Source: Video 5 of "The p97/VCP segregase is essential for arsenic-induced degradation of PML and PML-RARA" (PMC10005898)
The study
The authors use cultured human cells to ask what happens to the PML protein, which sits in discrete nuclear structures called PML nuclear bodies, when cells are given arsenic. They test whether the p97/VCP segregase and several of its cofactors have a role, using inhibitors and siRNA.

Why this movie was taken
It is the no-arsenic control for a set of siRNA movies. The cells are U2OS lacking endogenous PML (PML−/−) and expressing YFP-tagged PML isoform V. They received non-targeting siRNA, about 2 days before imaging according to the methods, and no drug. Green is YFP-PML; the green spots are PML bodies. There is no marker for DNA or cell outlines. Single panel, widefield, deconvolved, shown as a maximum projection of 5 planes 2 µm apart. One frame every 15 min for 9.75 h, at 37°C and 5% CO2. No clock is printed. Scale bar 5 µm. Deconvolution can leave artefacts at the image borders.

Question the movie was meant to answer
How do the number, size and brightness of YFP-PML bodies behave over about 10 h in control cells without arsenic?

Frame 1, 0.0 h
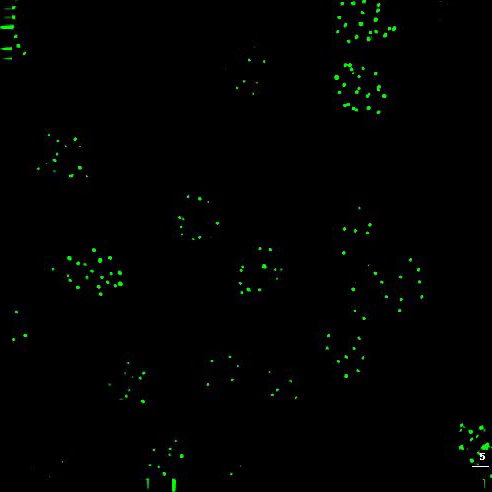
Each cluster of YFP-PML spots, roughly 15 µm across, most likely fills one nucleus, although no DNA marker confirms the boundary. Because these cells lack endogenous PML, the bodies are built on PML V supplied by the transgene. From other work, PML assembles through its RING, B-box and coiled-coil region into a shell, and its SUMO modifications and SUMO-binding motif recruit partners such as SP100 and DAXX. The bodies stay in place while their molecules exchange with the nucleoplasm, PML V relatively slowly. Arsenic binds PML cysteines and drives SUMOylation, then RNF4-dependent ubiquitylation and proteasomal degradation; the study asks whether p97 must extract the modified PML first. With no drug and non-targeting siRNA, this movie measures how bodies behave without that trigger.

At the start the bodies are assembled and discrete, but cells differ widely: some nuclei hold about five small bodies, others more than twenty, often larger and brighter. This probably reflects unequal transgene expression, perhaps also cell-cycle stage. In the close-up, several bodies in the rich nucleus touch or sit in pairs, which could be chance overlap in the projection, contact or fusion. Little YFP-PML shows between bodies, though deconvolution and display contrast could hide a dilute pool. Streaks at the borders should not be counted as bodies.

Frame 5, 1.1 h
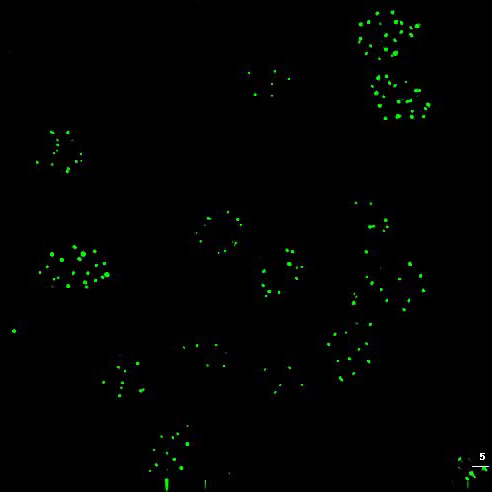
The cells hold their PML bodies steady while their nuclei move and deform. No nucleus that stays in view loses its bodies in a sustained way: the rich ones keep roughly twenty large bodies and the poor ones keep a few small, faint ones. The faint ones come and go between frames, probably because they pass between the widely spaced focal planes. The two rich neighbours shift by about 7-12 µm while other nuclei go different ways, so this is probably crawling and not stage drift. Cells leaving at the borders explain the losses there.

Within nuclei, spacing changes gradually. In one poorer nucleus, two bodies about 3 µm apart draw together over successive frames until they touch. In the nucleus just below it, another pair goes further: it touches at 0.8 h and reads as one brighter body at 1.1 h, a first fusion candidate that rests on a single frame. Chromatin motion could bring bodies together, but nuclear rotation or deformation would shorten the projected distance too. Contact alone does not show fusion. The steadiness fits continued PML supply balancing slow turnover, though an hour is too short to measure either.

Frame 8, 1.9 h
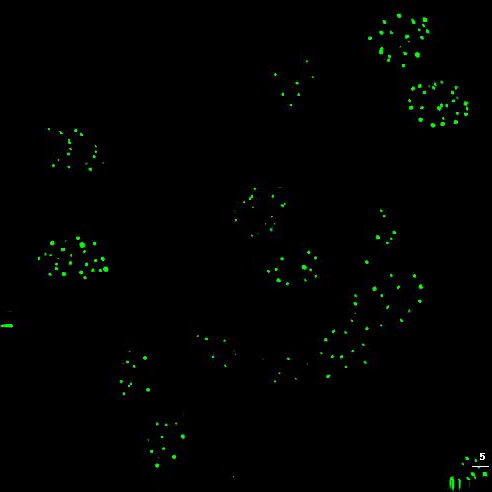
Two poorer nuclei now give the best candidates for PML body fusion. In one, the pair that was touching at 1.1 h briefly resolves into two bodies, then becomes a single, larger one that persists through the last two frames. In the nucleus just below it, two neighbours close in, touch and end as one brighter body. Fusion would pool their PML into one shell and lower the count without destroying protein. Stacking along the optical axis remains possible, particularly as the first nucleus also narrows, probably by rotating or deforming; lasting singleness would favour fusion.

Contact does not always end this way: in the lower of the two rich nuclei, a touching pair separates as the nucleus rounds out. That nucleus and the central one each travel about 12 µm in 45 min while the upper rich nucleus moves less, supporting individual crawling. Rich nuclei keep twenty or more bright bodies, with no general loss, so PML appears stable without arsenic so far.

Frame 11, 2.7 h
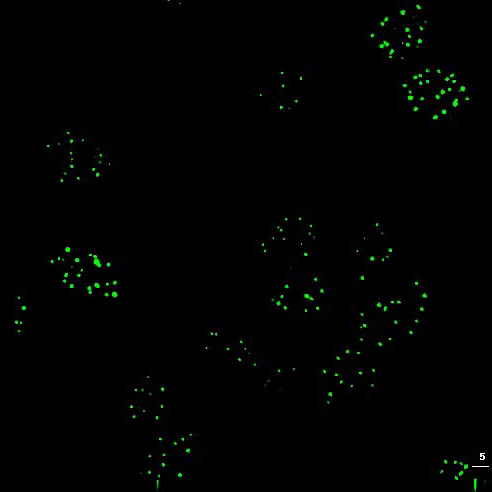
The cells keep their PML bodies while their nuclei go on moving, and the fusion evidence becomes mixed. In the narrow poorer nucleus beside the central cells, the largest body stays single in every frame, even as the nucleus broadens by 2.7 h. In that same nucleus, however, two neighbours look like one spot at 2.2 h, an elongated one at 2.4 h and two again at 2.7 h. Apparent mergers can therefore be transient contact or projection overlap, so persistence is the better test. In the rich nucleus on the left, the largest body ends elongated with neighbours touching it, probably contact or early fusion.

The central nucleus travels about 11 µm while the upper rich pair drifts the opposite way, again fitting crawling. The left-border streak gives way to a few discrete bodies as a nucleus enters, so it was probably a real body smeared at the edge, and this gain is migration, not assembly. Rich nuclei still show no sustained loss.

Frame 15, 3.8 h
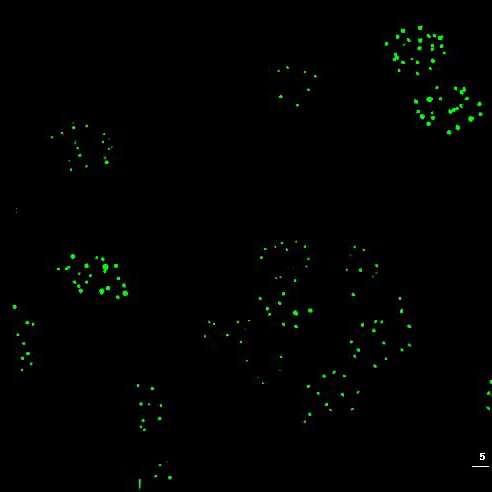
The PML bodies of the rich nuclei part after contact in one nucleus and apparently merge in another. In the left one, the elongated mass suspected of early fusion opens out: by 3.5 h it is a large, nearly round body with one small neighbour below it and two more above, the same bodies that could be told apart there at 2.2 h. Its shells had therefore pressed together or overlapped without fusing.

The lower nucleus of the upper pair gives better evidence for fusion. Two separate pairs there, one on each side of the nucleus, each become one larger body between 3.0 and 3.2 h, and both stay single for three frames while the nucleus travels about 6 µm. Persistence through that movement fits shells merging and pooling their PML better than brief projection overlap, though stacking along the optical axis is not excluded.

In that same nucleus, three or four bodies gather into a row and nearly touch by 3.8 h. Chromatin rearrangement might bring them together; they remain resolvable, so this is contact at most.

Most count changes are migration: nuclei leave at the lower border, while others enter at the sides and top. Both rich neighbours keep about twenty or more bright bodies, so any fusion is redistributing PML with no visible general loss.

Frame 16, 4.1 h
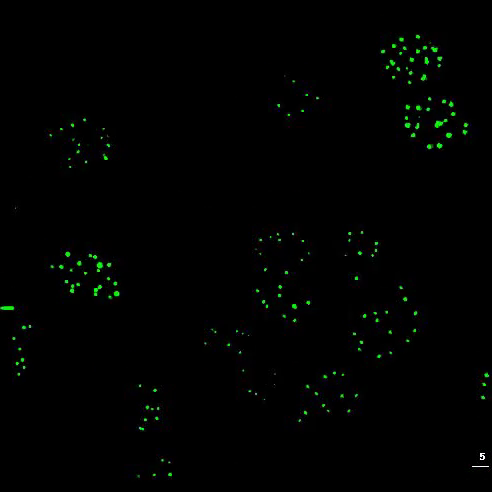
The rich nuclei still keep their PML bodies without arsenic, and the row of bodies in the lower nucleus of the upper pair draws tighter. Between 3.8 and 4.1 h, its near-touching members close into one compact, irregular cluster, with one small neighbour still distinct. Its lumpy outline suggests tight contact or overlap more than a finished merger, since a fully merged body would probably round up. In the same nucleus, a touching pair near the edge now reads as one body, though one frame cannot separate fusion from overlap as the nucleus travels about 5 µm. The nucleus above it gains two elongated, touching pairs, perhaps through rotation or chromatin movement.

In the left rich nucleus, the largest body stays nearly round, and its small neighbour stands slightly further off, about 1.6 µm between centres. This supports contact, not fusion, as the cause of the earlier elongated shape.

Few counts change through loss: the left-border streak arises as a body reaches the edge, while the lower-border streak becomes an ordinary body. Both support migration, not PML assembly or degradation.

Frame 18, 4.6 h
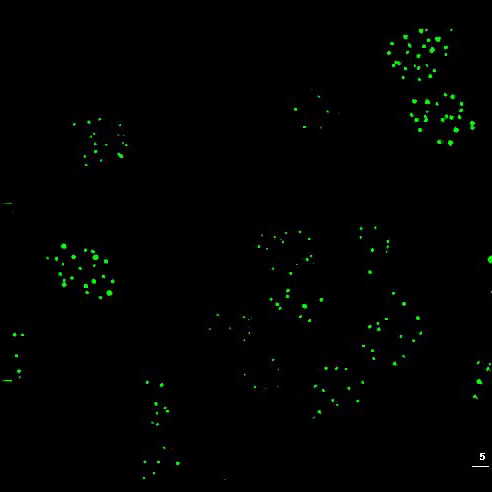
The clustered PML bodies in the lower nucleus of the upper rich pair separate, which shows that they had been in contact or overlapping and had not fused. By 4.3 h the compact cluster has opened into several distinct bodies, and at 4.6 h they still lie as close neighbours. An elongated spot on the other side of that nucleus also resolves into two. Two bodies at its outer edge move the opposite way, closing a small gap until they touch. Chromatin motion and nuclear rotation could explain both directions, and intact shells probably resist merging even when they touch.

The left rich nucleus shows the same reversibility: the small body that had pressed against its largest one moves off, from about 1.6 to 2.5 µm between centres, and the large body stays round without it.

Without arsenic, the rich nuclei show no sustained loss of PML bodies. Count changes at the borders still reflect migration: one nucleus leaves on the left while others enter on the right, one bringing a large, bright body.

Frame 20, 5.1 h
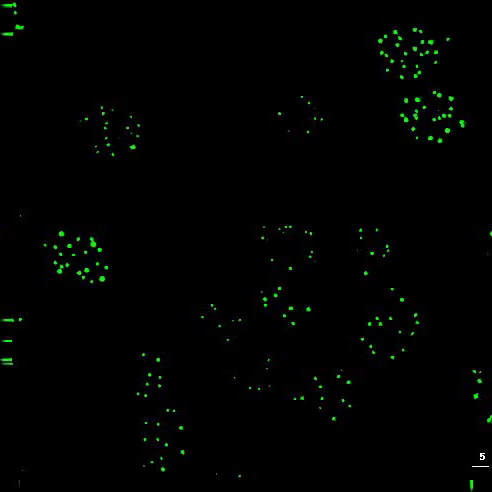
Most PML bodies behave as stable, separate objects: in the left rich nucleus, about 22 remain through the interval, and their constellation is so well kept that most can be matched one to one as the nucleus moves about 4 µm. Chromatin probably holds them in place. Two neighbours near its lower edge touch at 4.9 h and separate by 5.1 h; in the central nucleus, a touching pair also comes apart. Contact is therefore often reversible, and a small body that now comes up against the largest one need not fuse with it.

The upper-left nucleus shows the opposite outcome. Two bodies pressed together there at 4.6 h read as one bright, slightly oval body at 4.9 and 5.1 h, as expected if their shells are merging and starting to round up. The edge pair in the lower nucleus of the upper rich pair stays touching, with no clear merging.

Count changes again come from crawling: a nucleus moves inward about 12 µm from the lower border, revealing more bodies, while one leaves at the left and another enters above it. With no visible dimming or loss in the rich nuclei, PML still appears stable without arsenic.

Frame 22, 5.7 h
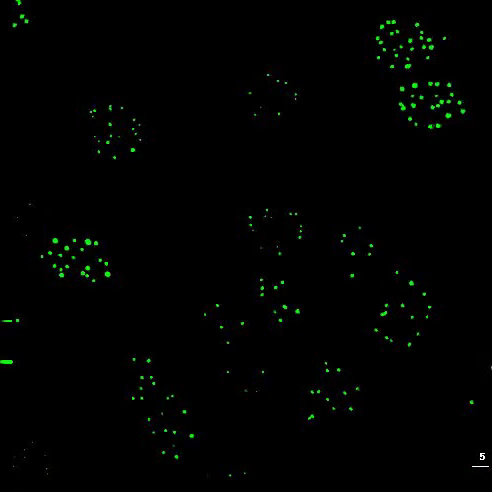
Contact between PML bodies again proves reversible: in the lower nucleus of the upper rich pair, the edge pair that touched at 4.6-5.1 h is apart by 5.4 h and stays so at 5.7 h, and a pair at its top also separates. The shells evidently kept their identity through that contact.

Elsewhere bodies merge or close in. In the upper-left nucleus, the oval body formed from two at 4.9 h stays single and becomes round by 5.7 h; a body that rounds up in this way is the best sign so far that shells can fuse. A small neighbour against the largest body of the left rich nucleus is no longer resolved at 5.4 or 5.7 h, and a touching pair in the upper rich nucleus becomes one elongated body. Both could be fusion, though both nuclei are changing shape, so overlap remains possible.

The rich nuclei still hold twenty or more bright bodies. At the right border most bright bodies vanish after 5.4 h, probably by migration, but one remaining inside the border means that rotation out of focus or mitosis cannot be excluded. A nucleus with very faint bodies appears at the lower left, probably a low expresser crawling in.

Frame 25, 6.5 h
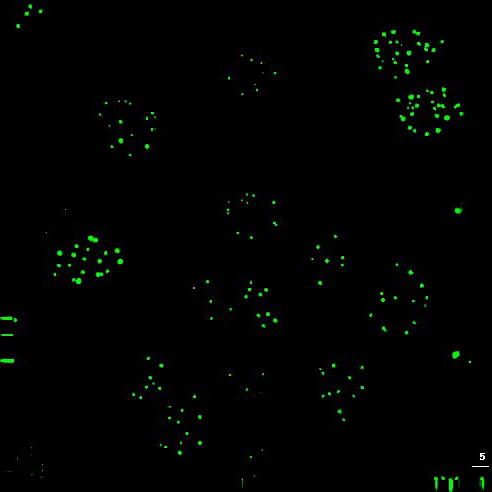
A cell at the right border may have divided. Large, bright lumps of YFP-PML lie there at 6.2 h, two of them about 14 µm apart, and at 6.5 h two lie well separated inside the border, one with a small companion and neither within a nuclear constellation. From other work, mitotic PML bodies lack SUMO conjugates and SP100 and aggregate into fewer, larger accumulations, which then persist in the cytoplasm of new G1 cells (PMC6721746). I therefore give mitosis more weight than the 5.7 h note did. Against this, a large, bright body already sat at the same border from 4.3 to 5.4 h, longer than a mitosis usually lasts, so at least one lump may be an older body. Without a DNA marker, and with displacements this large between frames, rounded or drifting cells remain possible.

The rich interphase nuclei retain twenty or more bright bodies. In the lower of the upper pair, two touching bodies at the bottom edge separate, while several small ones become visible inside, probably by rotating into focus rather than assembling. In the upper-left nucleus, two neighbours are replaced by one larger body at 6.5 h, a fusion candidate resting on one frame. Bodies appearing at the lower border indicate another arriving nucleus.

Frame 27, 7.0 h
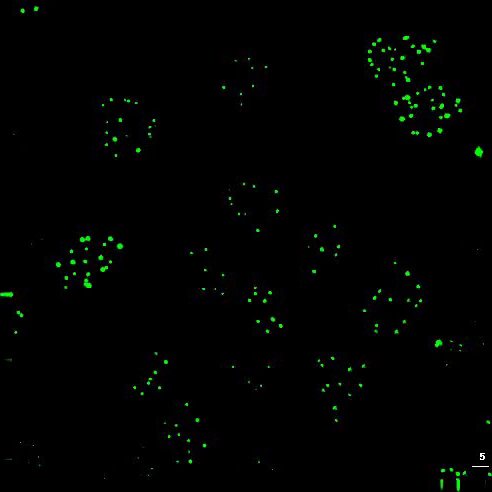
The right-border cells strengthen the case for a recent division. Beside the lower large lump of YFP-PML, which persists, one or two faint specks at 6.8 h become a loose group of several small bodies by 7.0 h. From other work, daughter cells keep mitotic PML aggregates into early G1, often in the cytoplasm, while new bodies form in the re-formed nucleus; this off-centre lump fits that, and the small bodies could be the first new assembly in this movie, although a dim nucleus crawling in or coming into focus looks the same. The upper lumps, two large ones and a small one at 6.8 h, give way to one at 7.0 h, through merging, overlap or exit.

The left rich nucleus turns but keeps its roughly twenty bright bodies, and its largest stays single. A pair at its top opens slightly, again reversible contact. In the upper-left nucleus the 6.5 h fusion candidate stays single for two more frames, favouring fusion. Interphase cells still show no general PML loss without arsenic.

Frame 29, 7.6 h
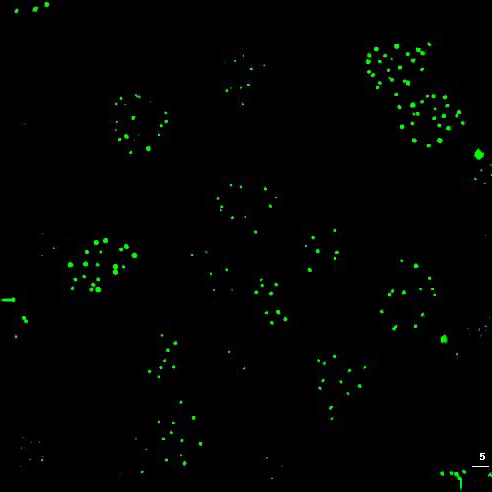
The cells at the right border now look more like post-mitotic daughters. By 7.3 h several small YFP-PML bodies appear beside the upper large lump, as they had beside the lower one, and both groups persist at 7.6 h. The lower group now lies about 10 µm from its lump, roughly twice its 7.0 h distance. This fits PML bodies re-forming in nuclei while mitotic aggregates remain in the cytoplasm, but dim nuclei coming into focus are still possible. The lumps are more than 50 µm apart, so they need not belong to sister cells.

In the left rich nucleus, the top pair separates fully and a lower-edge clump opens into three bodies, again showing reversible contact. Elsewhere in it, a small body is no longer resolved from its larger neighbour in either later frame, a fusion candidate, while that neighbour and another large body close in until they touch. Interphase rich nuclei still keep about twenty or more bright bodies, so turnover without arsenic causes no visible net loss.

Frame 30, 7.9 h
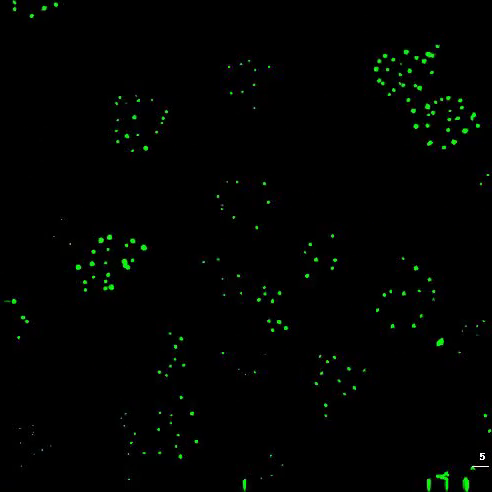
The rich interphase nuclei keep their PML bodies while they move, and no loss is visible beyond what migration and focus explain. The upper pair travels about 3-4 µm together, and most bodies can be matched one to one. In its upper nucleus, two neighbours at the outer edge now read as one elongated body; in the left rich nucleus, the two large bodies that touched at 7.6 h press into a clump that is still lobed. Both could be early fusion, but similar clumps have reopened before.

At the right border, the upper large lump of YFP-PML disappears in one step while some small bodies beside it remain. It lay only about 4 µm from the border, so exit is likeliest, though defocus or dispersal is possible. The lower lump and its scattered small companions persist, still fitting a post-mitotic cell.

A faint nucleus at the lower left shows more bodies, probably by coming into focus, while another nucleus leaves at the lower border.

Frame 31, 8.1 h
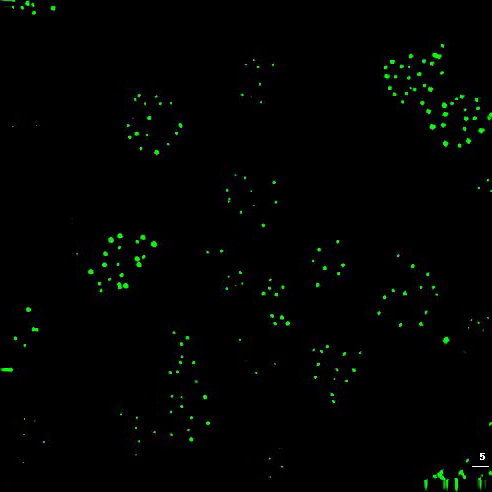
In the left rich nucleus, the PML bodies again prove able to press together without fusing: the lobed clump from 7.9 h opens into two distinct large bodies, so that fusion candidate fails. Near its lower edge, two smaller bodies draw together beside a larger neighbour, perhaps through local chromatin movement. About twenty bodies remain, with no visible loss, while the nucleus shifts roughly 3 µm. The outer-edge body in the upper nucleus of the upper pair stays elongated, so its fusion remains unresolved.

At the right border, the large YFP-PML lump changes from elongated to nearly round. Its components may have coalesced, although turning could produce the same projection. The small bodies remain separate from it, still consistent with a post-mitotic cell.

Nuclei moving inward at the left and top bring in more bodies, while those in the faint lower-left nucleus become harder to detect, probably through focus. Neither change requires PML assembly or degradation.

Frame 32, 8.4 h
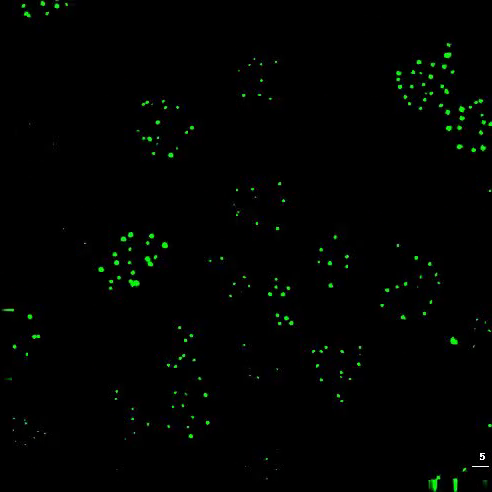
The PML bodies in the left rich nucleus keep making contact without clear merging. The two smaller ones that were drawing together at 8.1 h now press against their larger neighbour in a three-lobed clump, and two large bodies on the far side touch again. The rest of the constellation is preserved while the nucleus moves about 3 µm, so local chromatin movement or slight turning probably closes these gaps. Earlier clumps like these have reopened.

In the upper nucleus of the upper rich pair, the elongated outer-edge body becomes more compact and stays single, which modestly favours fusion. At the right border the large YFP-PML lump is lobed again, so its rounding at 8.1 h was probably turning and not lasting coalescence.

Nuclei travel different distances, with crawling the likeliest cause. The lower nucleus of the upper pair loses bodies only where it crosses the border, and the faint lower-left nucleus regains detectable ones, probably through focus. Nothing suggests general PML loss.

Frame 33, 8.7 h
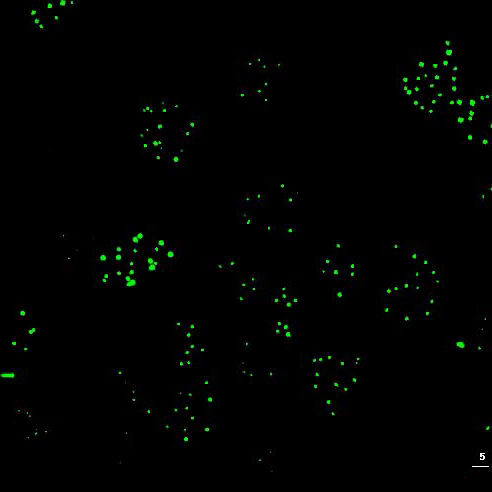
The PML bodies keep their number while their nuclei turn and deform. The left rich nucleus rotates by roughly 15°, its bodies sweeping round together, as expected if chromatin holds them. Such turning changes projected spacing: the large far-side pair opens slightly while the top pair closes until it touches. In the lower-edge clump, two of the three lobes now read as one elongated body, with the third still distinct; this is a fusion candidate, but earlier ones have reopened. In a poorer nucleus just below and to the right, a close pair separates from about 1.3 to 2.4 µm and all eight bodies remain.

In the upper nucleus of the upper rich pair, the outer-edge body stays compact and single, again modestly favouring fusion. The right-border YFP-PML lump persists, still fitting an inherited mitotic aggregate. The bodies at the lower-right border vanish together, most likely because that nucleus crawled out. Without arsenic, there is still no visible general PML loss.

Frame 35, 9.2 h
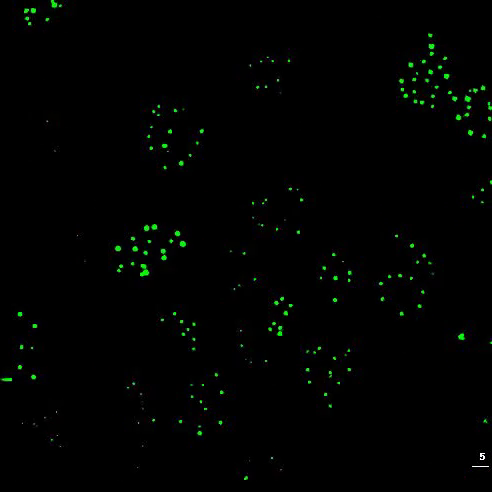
In the left rich nucleus, PML bodies crowd together without disappearing. The lower-edge fusion candidate from 8.7 h fails: its elongated body resolves into two lobes at 8.9 h, as another body moves down against the clump, where two members read as one by 9.2 h. A small body beside the far-side pair is unresolved in both later frames. The count thus falls from about 20 to 18 next to neighbours, which suggests fusion or overlap, not degradation. The top pair reopens as the nucleus travels about 5 µm.

In the poorer nucleus at the left border, a touching pair becomes one body and stays single for two frames, a better fusion candidate. The extra bodies just below it probably arrive with a nucleus crawling in. A poorer nucleus below the rich one reshapes yet keeps all eight bodies.

At the right border the large YFP-PML lump stays while its small companions mostly leave, which weakens the case that they share one post-mitotic cell. There is still no general PML loss without arsenic.

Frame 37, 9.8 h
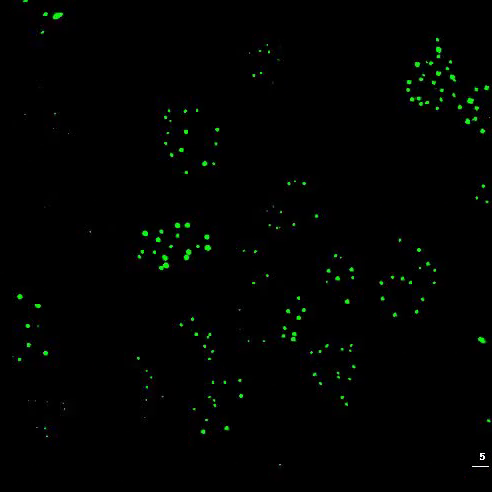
The left rich nucleus keeps all 18 of its PML bodies through this interval, while its cell crawls about 8 µm, most of it in the last 15 min. A ring-shaped nucleus to its right barely moves, so stage drift cannot explain this. The lower-edge clump partly reopens, while the two members that read as one at 9.2 h still form one elongated body; because it has not rounded up, contact remains as likely as fusion. The poorer nucleus below keeps eight bodies, two of them now touching.

At the top-left border, about seven bodies give way to four, one a large, elongated mass. Fusion, overlap, border exit or mitotic aggregation could each explain this. The left-border streak resolves into bodies, again supporting migration.

Over this time without arsenic, interphase PML bodies persist in broadly steady number, but they do not stay the same size: the YFP-PML area of the left rich nucleus is about 1.5 times its 0 h value, and the bodies of the upper-left nucleus have also become larger or brighter. Production therefore probably at least balances turnover. Many contacts reverse, while several mergers last and pool PML into fewer, larger bodies. This is the baseline against which arsenic-induced loss can be judged.

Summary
PML V assembles into nuclear bodies whose PML content depends on supply, turnover and mergers. In these PML−/− cells the transgene is the only PML source, so unequal expression probably explains why some nuclei held a few faint bodies and others twenty or more bright ones at 0 h. Nuclei moved separately, some by more than 20 µm, while constellations turned slowly, probably held by chromatin. Bodies often touched and separated: a cluster at 4.1 h reopened by 4.3 h, and in the left rich nucleus an elongated mass at 3.0 h and a clump at 7.9 h both opened again. Other pairs stayed single for an hour or more, notably two in the lower nucleus of the upper pair from 3.2 h, one in the upper-left nucleus from 4.9 h, which rounded up, and one in the left rich nucleus from 5.4 h. Large YFP-PML lumps at the right border at 6.2 h may be mitotic aggregates, although a large body was already there from 4.3 h. Most gains and losses occurred as nuclei crossed borders or changed focus.

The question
Largely answered for number. Without arsenic, tracked interphase nuclei showed no sustained general loss: the left rich nucleus had roughly 20-22 bodies at 0, 3.8 and 6.5 h and 18 at 9.8 h, and a merged-looking pair there reopened in the next frame. The drop occurred among crowded neighbours, favouring merging or overlap over degradation. Size was not constant: YFP-PML area rose gradually, by about 50% in the left rich and upper-left nuclei. Because the brightest bodies sit near the display ceiling, a brighter body also covers more area, so growth and brightening cannot be separated; either way, PML per body did not fall. The paper's untreated movie shows a similar rise (about 65% in total spot area over its length), whereas the same measure falls by about 80% in the non-targeting siRNA movie with arsenic, so this method would have caught such a loss here. Border crossings, widely spaced planes and absent nuclear outlines limit counting, and steady bodies do not measure turnover. Times follow the labels; at one frame per 15 min, 9.8 h is really 9.0 h, and three more frames, also without general loss, complete the 9.75 h.

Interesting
First, bodies gained area in the left rich and upper-left nuclei while losing few by count. Mergers alone would redistribute PML and may not explain this; continued PML V accumulation is likely, since the untreated movie does the same, but focus could contribute. High confidence in the gain, low in cause. Test: integrate YFP per nucleus in finely spaced, unsaturated stacks, with and without cycloheximide.

Second, touching bodies had two outcomes. Many separated, while at least eight pairs became one body for an hour or longer, so PML V shells appear to resist fusion but not to prevent it. High confidence that apparent contacts reverse, moderate that some pairs truly fuse. Test: fast 3D super-resolution imaging, photoconverting one partner to detect mixing, and comparing isoforms and SUMO-site mutants.

Third, large lumps lay at the right border, and an elongated mass appeared at the top left by 9.8 h. Mitotic PML does aggregate and persist in the cytoplasm of new G1 cells (PMC6721746), and small bodies appeared beside the right lumps at 7.0-7.6 h, but most companions of the lower lump left by 9.2 h. Low confidence. Test: image with H2B and lamin markers through division, then stain for SUMO, SP100 and DAXX.

